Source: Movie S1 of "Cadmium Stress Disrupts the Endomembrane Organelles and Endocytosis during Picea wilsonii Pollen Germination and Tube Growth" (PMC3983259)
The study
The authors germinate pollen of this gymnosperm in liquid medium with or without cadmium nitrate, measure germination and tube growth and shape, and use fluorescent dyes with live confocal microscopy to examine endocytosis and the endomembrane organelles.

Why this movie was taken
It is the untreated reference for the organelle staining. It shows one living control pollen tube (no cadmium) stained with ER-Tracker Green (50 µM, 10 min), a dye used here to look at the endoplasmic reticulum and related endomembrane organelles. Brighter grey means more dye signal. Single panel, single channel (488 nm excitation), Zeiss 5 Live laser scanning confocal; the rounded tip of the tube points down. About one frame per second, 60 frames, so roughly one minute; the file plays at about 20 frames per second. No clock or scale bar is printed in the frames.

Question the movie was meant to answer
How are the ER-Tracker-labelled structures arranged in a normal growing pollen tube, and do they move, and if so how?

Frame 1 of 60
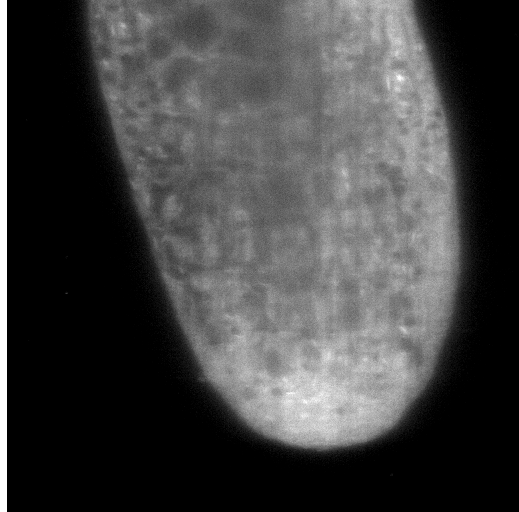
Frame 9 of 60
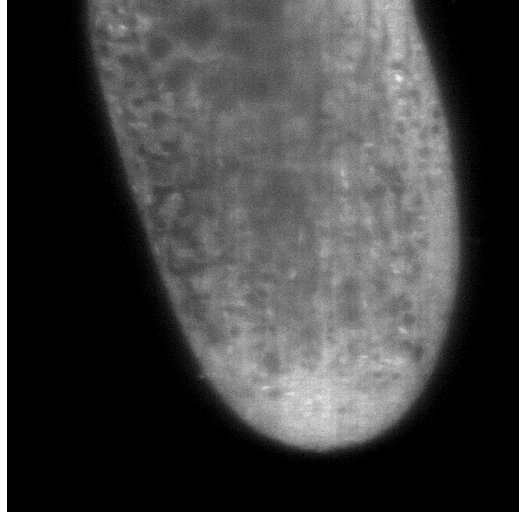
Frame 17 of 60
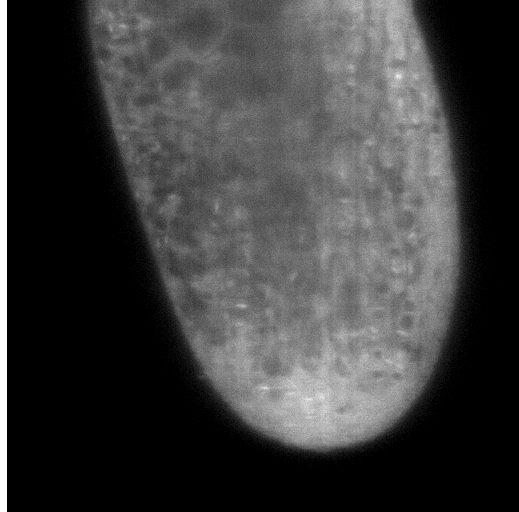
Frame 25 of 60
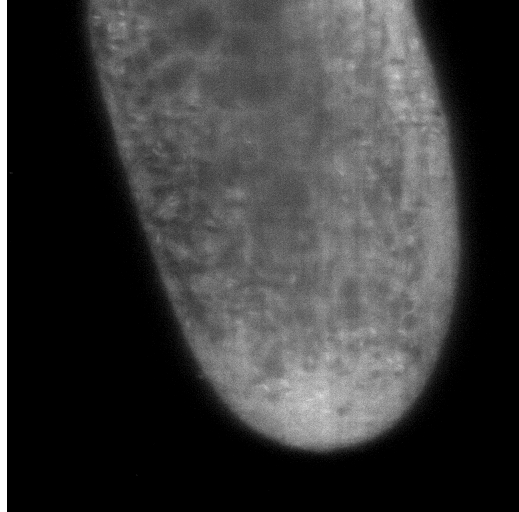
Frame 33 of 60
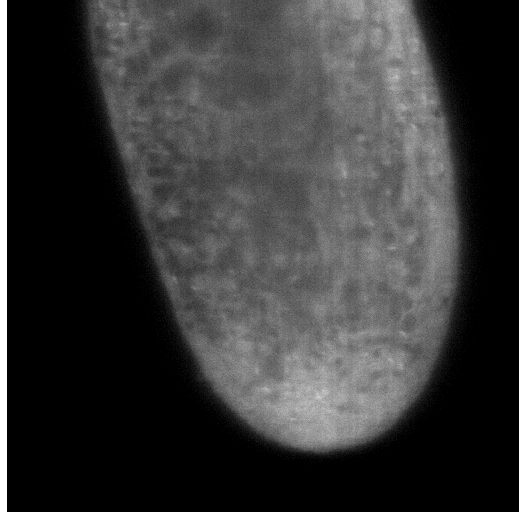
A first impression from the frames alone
The untreated reference tube is nearly stalled, and its core drift weakens during imaging. Seen: large bodies barely move, the outline is fixed, and the notes put net displacement at about 3% of tube width in a minute, with the core creep mostly in the first half, while signal falls by about 28%. Established: living pollen tubes usually stream visibly within seconds. ER-Tracker Green carries glibenclamide, a drug that binds ion-channel-associated receptors in animal cells, and is commonly used near 1 µM, far below the 50 µM used here. Inference: staining, 488 nm light or mounting may have slowed this 'normal' cell. If so, it is a weak baseline for judging motility under cadmium. Slow conifer streaming or unresolved fast carriers are the alternatives.

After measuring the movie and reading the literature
Spruce pollen tube creeps slowly, not stalled
In one untreated spruce pollen tube the contents creep tipward in the middle and backward along one side, and its nearly fixed outline is what slow spruce growth predicts; the central creep roughly halves during the minute, but no test exists that could say whether dye, light, drift or chance caused it.

First, what cannot be tested: whether dye, laser light or mounting slowed this cell. That needs unstained, dark or lower-dose tubes, and the paper has one movie of one tube. The causal claim therefore stays open.

The reader saw an untreated spruce pollen tube whose outline hardly moves and whose core creep fades while the dye bleaches. Bleaching is real, 28% over the minute. The outline is nearly fixed, the tip advancing 0.76 px (CI 0.29-1.32), with no advance in the second half. That says little about health. The paper gives normal growth as about 10 µm per hour, 0.17 µm in a minute, about one to three pixels; the measured advance is at the low end or below. A review puts spruce at about 20 µm/h against 300-1500 in flowering plants, where the expectation of fast streaming comes from.

Inside, this cell is not stalled. Early on, core patches move tipward in 14 of 17, 15 of 16, 17 of 19 and 13 of 16 on four grids, and late right-flank patches move rearward in 10 of 13 to 13 of 13. Core texture is largely rearranged in a minute (correlation 0.13). This fits the direct fountain known in conifers, as the authors describe it, though the left flank, with 3-4 patches, shows no clear return stream.

The core drift does weaken, from 1.1-1.4 to 0.5-0.9 px per 10 frames, in 11-14 of 16-19 patches. About two thirds falls in the first half, so the reader was roughly right; whether the fall is gradual or late depends on the grid. It is not bleaching noise, fixed pattern or gross defocus. But the right flank becomes more rearward, and the shear between core and flank is unchanged within error on all four grids. That speaks against a general slowdown and leaves room for a small common shift. Against such a shift, apex and rear patches do not follow it, and core relative to them still falls.

One hint favours the reader: in Fig 3A a stained control tube seems to elongate only 1.3-1.9 µm where about 4 would be average. This is by eye, one tube, another dye. ER-Tracker is a glibenclamide conjugate, used at 500 nM in animal cells; I found no test of 50 µM in pollen, and the direct speed reference for this species was not open.

The paper makes no claim about motility under cadmium, so the weak-baseline concern touches no stated conclusion. I judge this ordinary slow streaming with a real, unexplained dip in one tube.

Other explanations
1. Dye or 488 nm light slowed this tube (about 15%). FOR: 50 µM for 10 min; ER-Tracker is a glibenclamide conjugate, used at 500 nM in animal cells; core drift falls during exposure; tip advance low; in Fig 3A one FM4-64-stained control tube advances only about 1.3-1.9 µm over the 0 to 25 panels against 4.2 µm at the average rate if the labels are minutes (by eye, other dye). AGAINST: right-flank flow does not fall and shear is unchanged within error. No dose, light or unstained control exists.
2. Rigid or focal drift, i.e. a small common rearward shift late (about 20%, may act together with the best explanation). FOR: core and right flank both shift rearward late, by about -0.6 px per 10 frames on one grid, and shear is unchanged on four; right wall retracts. AGAINST: apex and rear core patches show no matching shift, and core relative to them still falls to 0.36 and 0.11; wall sharpness is steady. Slow tilt is not excluded.
3. Spontaneous stop-go streaming: counted within the best explanation; right-flank speed swings from +0.2 to -1.5.
4. Measurement loss from bleaching: under 5%, rejected.

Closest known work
PMC3983259 (opened, source): same movie, fountain motility and about 10 µm/h; no speeds or trend.
PMC8309077 (opened, nearest outside paper): slow spruce growth and a direct fountain, forward in the centre and back at the periphery. Same: slow, tipward core, rearward edge. Differs: no ER-Tracker or light effect in the passages read. Left as new: only the within-minute core dip in 1 tube, of unknown cause.
PMC3795706 (opened): Pinus bungeana control tubes 24.1 µm/day.
PMC5034647 (opened): ER-Tracker is fluorescent glibenclamide, 500 nM for imaging, up to 10 µM for 24 h tested in animal cells; no plant data, no clear separate ER-Tracker toxicity result in the passages read.
PMC4692408 (opened): P. wilsonii tubes, no streaming speed found.
PMC3402901 (opened): cites Zheng et al. 2010 on mitochondrial speed in P. wilsonii tubes; not found in open form, so the normal speed is unresolved.
PMC10346980 (opened): no numerical speeds in the passages returned.

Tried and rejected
Automatic spot tracking for fast carriers: too few above the shuffled null; by-eye kymograph streaks of 1-2 px/frame were not confirmed. First left-wall edge measure hit a white file border, redone cropped. Whole-frame correlation mixes zones, replaced by per-zone analysis. Fixed pattern, bleaching noise and gross defocus as causes of the core decline: rejected. My earlier reading that counterflow itself weakens late is withdrawn: shear is unchanged within error on four grids, falling only in a check. Searches for ER-Tracker or glibenclamide toxicity in pollen, and light-induced arrest, gave no direct test.

